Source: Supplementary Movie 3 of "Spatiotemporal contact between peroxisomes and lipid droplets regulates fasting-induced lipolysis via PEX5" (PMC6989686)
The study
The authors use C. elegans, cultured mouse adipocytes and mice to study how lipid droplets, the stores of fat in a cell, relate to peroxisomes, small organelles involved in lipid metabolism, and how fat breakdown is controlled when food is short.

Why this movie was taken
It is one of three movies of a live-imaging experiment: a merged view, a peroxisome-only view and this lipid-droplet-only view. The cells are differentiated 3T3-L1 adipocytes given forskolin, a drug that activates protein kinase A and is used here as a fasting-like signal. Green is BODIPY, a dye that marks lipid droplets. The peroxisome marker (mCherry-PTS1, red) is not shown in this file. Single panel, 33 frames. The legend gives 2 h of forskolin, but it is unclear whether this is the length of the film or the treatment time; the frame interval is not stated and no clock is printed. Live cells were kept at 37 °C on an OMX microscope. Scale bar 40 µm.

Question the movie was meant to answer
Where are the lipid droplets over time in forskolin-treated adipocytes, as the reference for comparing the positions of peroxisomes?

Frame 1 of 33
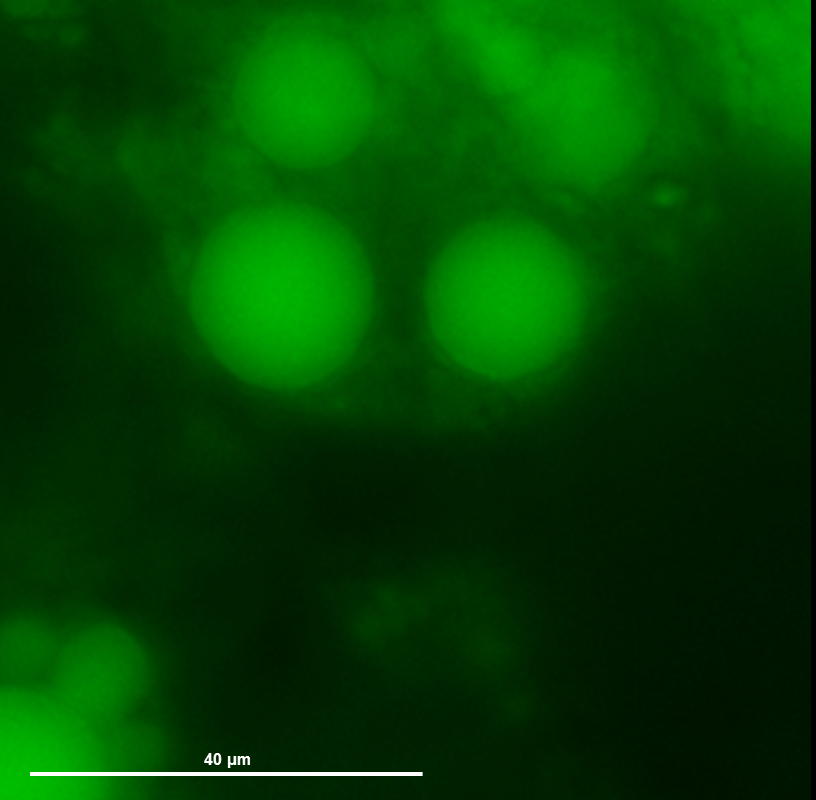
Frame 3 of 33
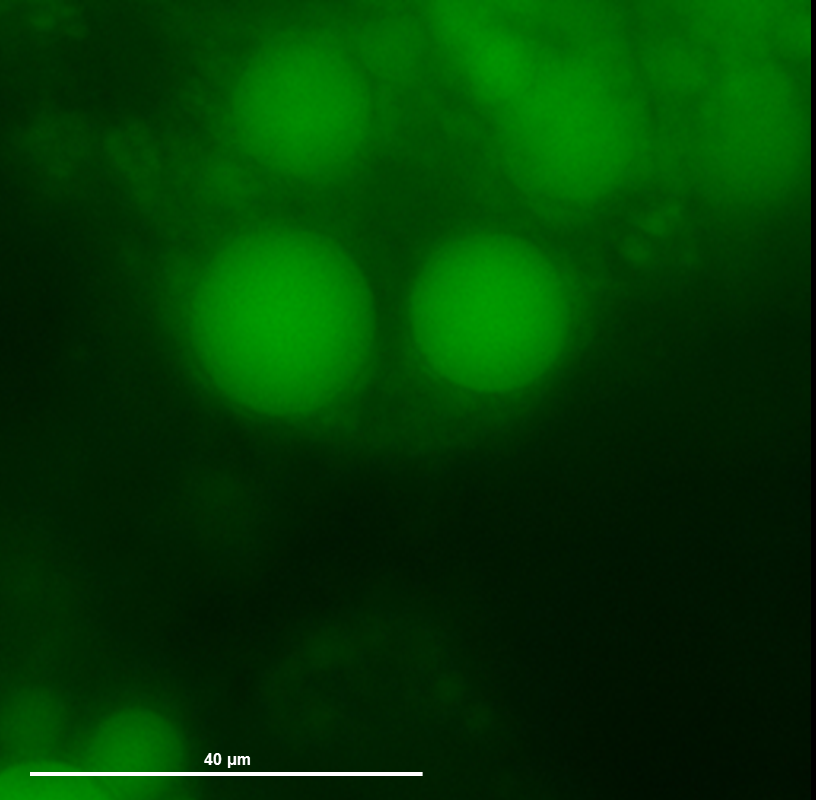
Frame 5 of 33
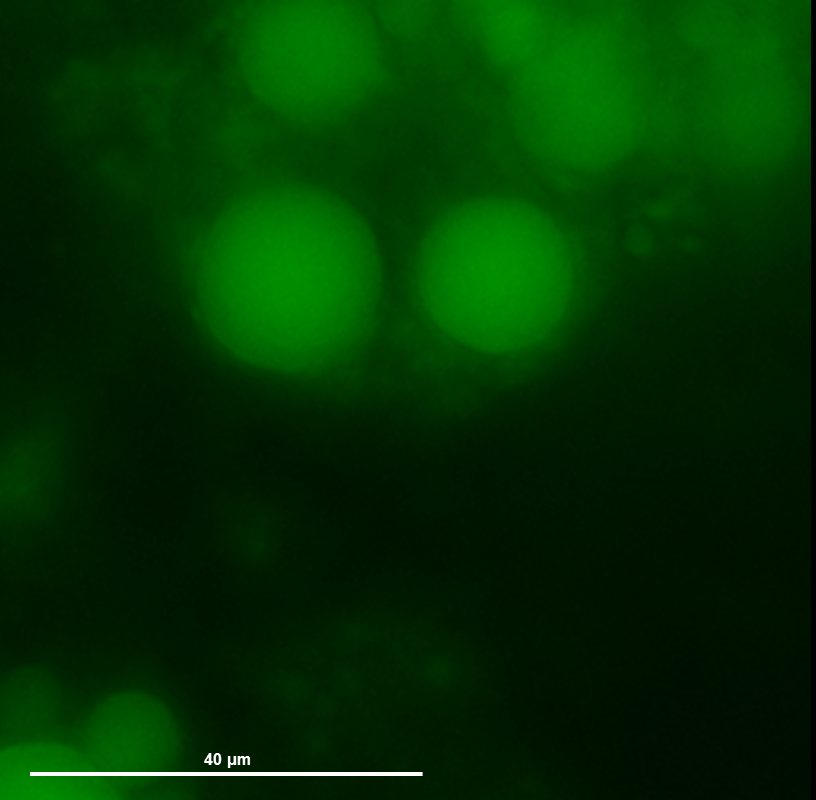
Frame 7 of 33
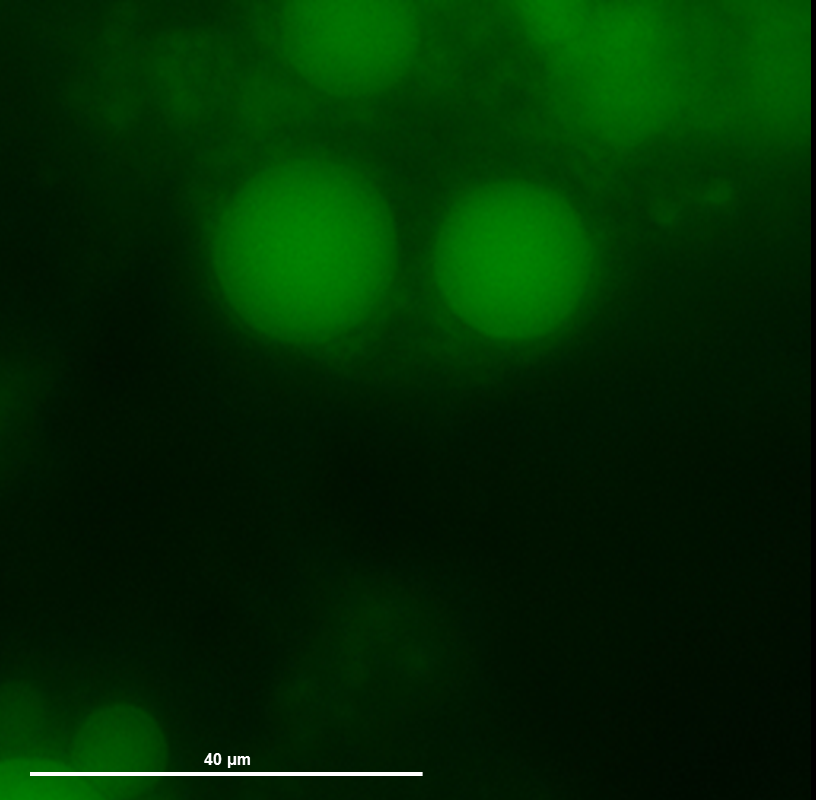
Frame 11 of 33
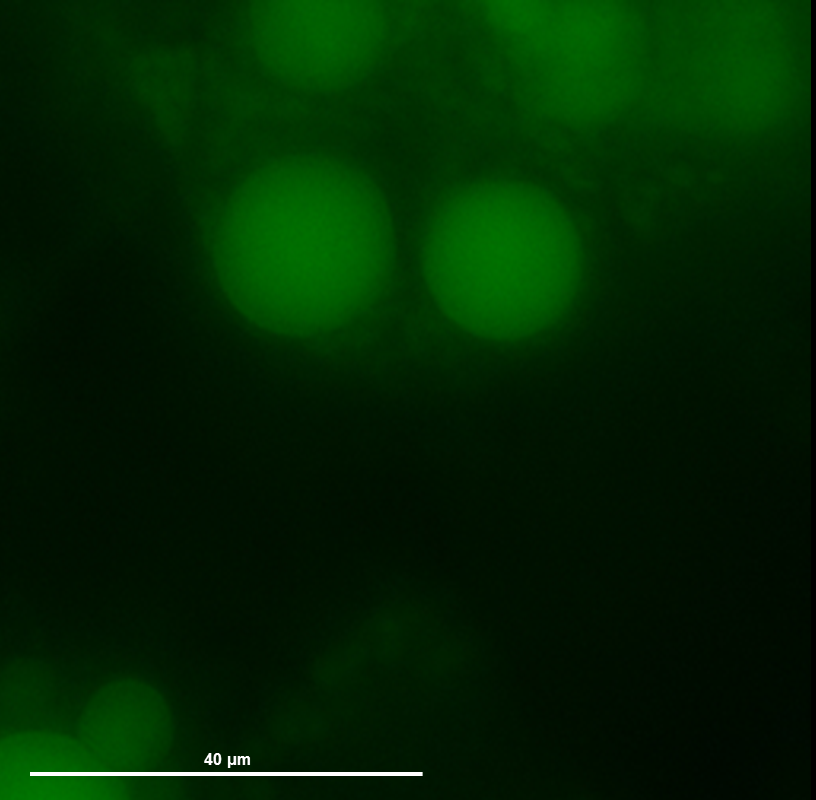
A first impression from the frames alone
The larger droplet's outline shrinks at each successive moment of best focus. Seen: the rim goes in and out of focus, but the better-focused moments form a falling series, not a return to the first size: about 19 µm at frame 1, about 18 µm around frame 12, about 17 µm around frames 19-20, and roughly 15-16 µm at frame 33. My readings are approximate and the last is the least certain. Where the pair abuts in projection in frames 25-33, no lens of added BODIPY signal is visible, although an intact 19 µm sphere lying over or under its partner might be expected to add out-of-focus light there. Established: forskolin/PKA drives triglyceride lipolysis. Inference: the notes favour an off-centre focal plane, but real loss of oil deserves a test. Taken literally, the outline implies loss of nearly half the volume, which would be very large. Sectioning or deconvolution of a plane progressively farther from the equator could give the same series.

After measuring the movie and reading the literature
Fat droplet looks smaller mostly by leaving focus
In one fat cell given a fat-burning drug, the outline of one of two measured oil droplets falls by about a fifth in width, but the outline rises and falls with signs of focus, so most of the shrinkage is probably the droplet moving out of the focal plane, and any real loss of fat cannot be measured from this movie.

Two tests that would decide this cannot be run: there is no z-stack and no vehicle or lipase-inhibitor control, and simulation could not choose between an intact and a smaller sphere because the microscope's blur is unknown. What follows concerns one cell and two droplets.

Forskolin makes fat cells break down stored triglyceride, so a droplet that shrinks on film invites the reading that its oil is being burned. The fall in outline is real as a measurement: all four edge estimators show the larger droplet losing 18-23% of its diameter (circle fit 18.9 to 14.5 µm), while its neighbour loses 3-4%.

The path of the fall speaks against loss of oil as the main cause. At frame 16 the outline is small, and one frame later it is 1-1.8 µm larger by all four estimators. A later recovery, frames 28 to 33, appears in only three of four. The light collected from the droplet relative to its neighbour falls and recovers at the same time, and its frame-16 value is the one seen again at frame 33, though frames 25-32 go lower. With the slow trend removed, the outline still follows relative brightness, and shrinks when sharp peroxisomes lie across the droplet's face (rho -0.61 to -0.72), as expected when the plane cuts near a cap. The droplets' centres also close to about 16 µm, less than two intact spheres side by side would allow, so intact droplets would have to stack in depth. An intact sphere 6-7 µm off focus would show the late outline.

Several measurements go the other way. The left rim is no softer late than early. Frame-to-frame changes in peroxisome contrast do not reach significance, nor do those between brightness ratio and one of the four estimators. At matched brightness ratio a decline remains, -2.3±0.6 µm over the film. Some blur settings favour a smaller sphere, and the stacking works only if the droplets lie on opposite sides of the plane. I therefore put a mainly focal origin at about 75%, with a real loss of about 1 µm quite possible within it: published forskolin rates would allow that. The cause of the focal shift is untested.

The paper shows this cell in Supplementary Fig. 1f, where the droplet looks smaller at 120 min, without comment; Figs 1 and 6 do not show this film. The practical caution is narrow: in this recording, peroxisomes over the face of the larger droplet late in the film cannot safely be counted as new contacts. A near-halving of its volume is not supported.

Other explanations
1. Literal loss of about half the oil (about 12%). For: at blur setting ta 1.5 the in-focus shrunken sphere fits better than the intact one in 3 of 4 axis profiles (f26, 31, 33) and intermediate radii 8.5-9.0 win in those same 3 at ta 1.0; unchanged rim width; residual trend at matched ratio. Against: at ta 0.6 the intact sphere wins in 4 of 4, and f16 favours intact at all 3 settings; the one-frame regrowth; puncta over the droplet; neighbour loses only 3-4%. Implied volume loss would be 48-55% from the circle fits.
2. Real loss and focus of comparable size (about 13%); a smaller real loss of about 1 µm on top of focus (about 35%) is counted within the main explanation. For: right droplet -0.65 µm with a sharp rim; a quoted forskolin efficiency in model adipocytes, 0.004 µm3/min/µm2, would give about 1.3-1.5 µm in 160-190 min (inference: frame interval inferred, and that rate assumed 5 µm droplets). Against: about 2.3-2.5 µm of defocus explains the right droplet as well.
3. Bleaching or display scaling (under 5% as main cause): signal dims strongly but the right outline is stable.
4. Oil transfer to the right droplet (under 3%): it does not grow.
5. "No bright lens excludes an intact sphere": not a valid test here; off-focus intact models also give a dip, though shallower than seen in f26-33 and deeper than seen in f16 (plot).
6. Puncta are peroxisomes recruited onto the droplet by forskolin, not a focus sign: recruitment may add to them, but sharp puncta over the disc centre still place the plane near a cap (inference).

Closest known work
Nearest: PMC12836352 (opened, passages): spectroscopic sizing of single droplets in live primary adipocytes under forskolin or isoproterenol. Same: individual droplet diameter over hours of forskolin. Different: not dependent on a rim in one plane; forskolin changes up to about 0.5 µm, treated-cell rates up to about 1 µm/h; cites 0.004 µm3/min/µm2 for model adipocytes. After it, nothing of demonstrated novelty is left here: only an untested possibility that two neighbours lose oil unequally.
PMC5678101 (opened, passages): perilipin 1 and lipolysis in human adipocytes; no droplet-size time series found.
PMC6989686 (source, opened): same cell, no droplet sizing.
A search for focal error in droplet sizing returned no direct match (titles and abstracts only).

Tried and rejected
Sphere-profile fits for true radius: radius, depth and blur are degenerate; left 9.25-10.5 µm in f1-12 except 9.0 at one setting, 7.25-8.5 in f28-33; right biased by up to 0.9 µm. Aperture light as a volume meter: reads 1.13 early where intact spheres should give about 1.3-1.6, so it fails its known case and is used only to show reversibility. Core/ring red signal: rho 0.08. Small bottom-left droplet as control: scatter 8.4-10.0 µm. First packing calculation used a wrong column, replaced by a check. My earlier wording that the left rim stays soft as proof of defocus is withdrawn: it is no softer than at the start. Second late reversal (f28-33) demoted: 3 of 4 estimators.

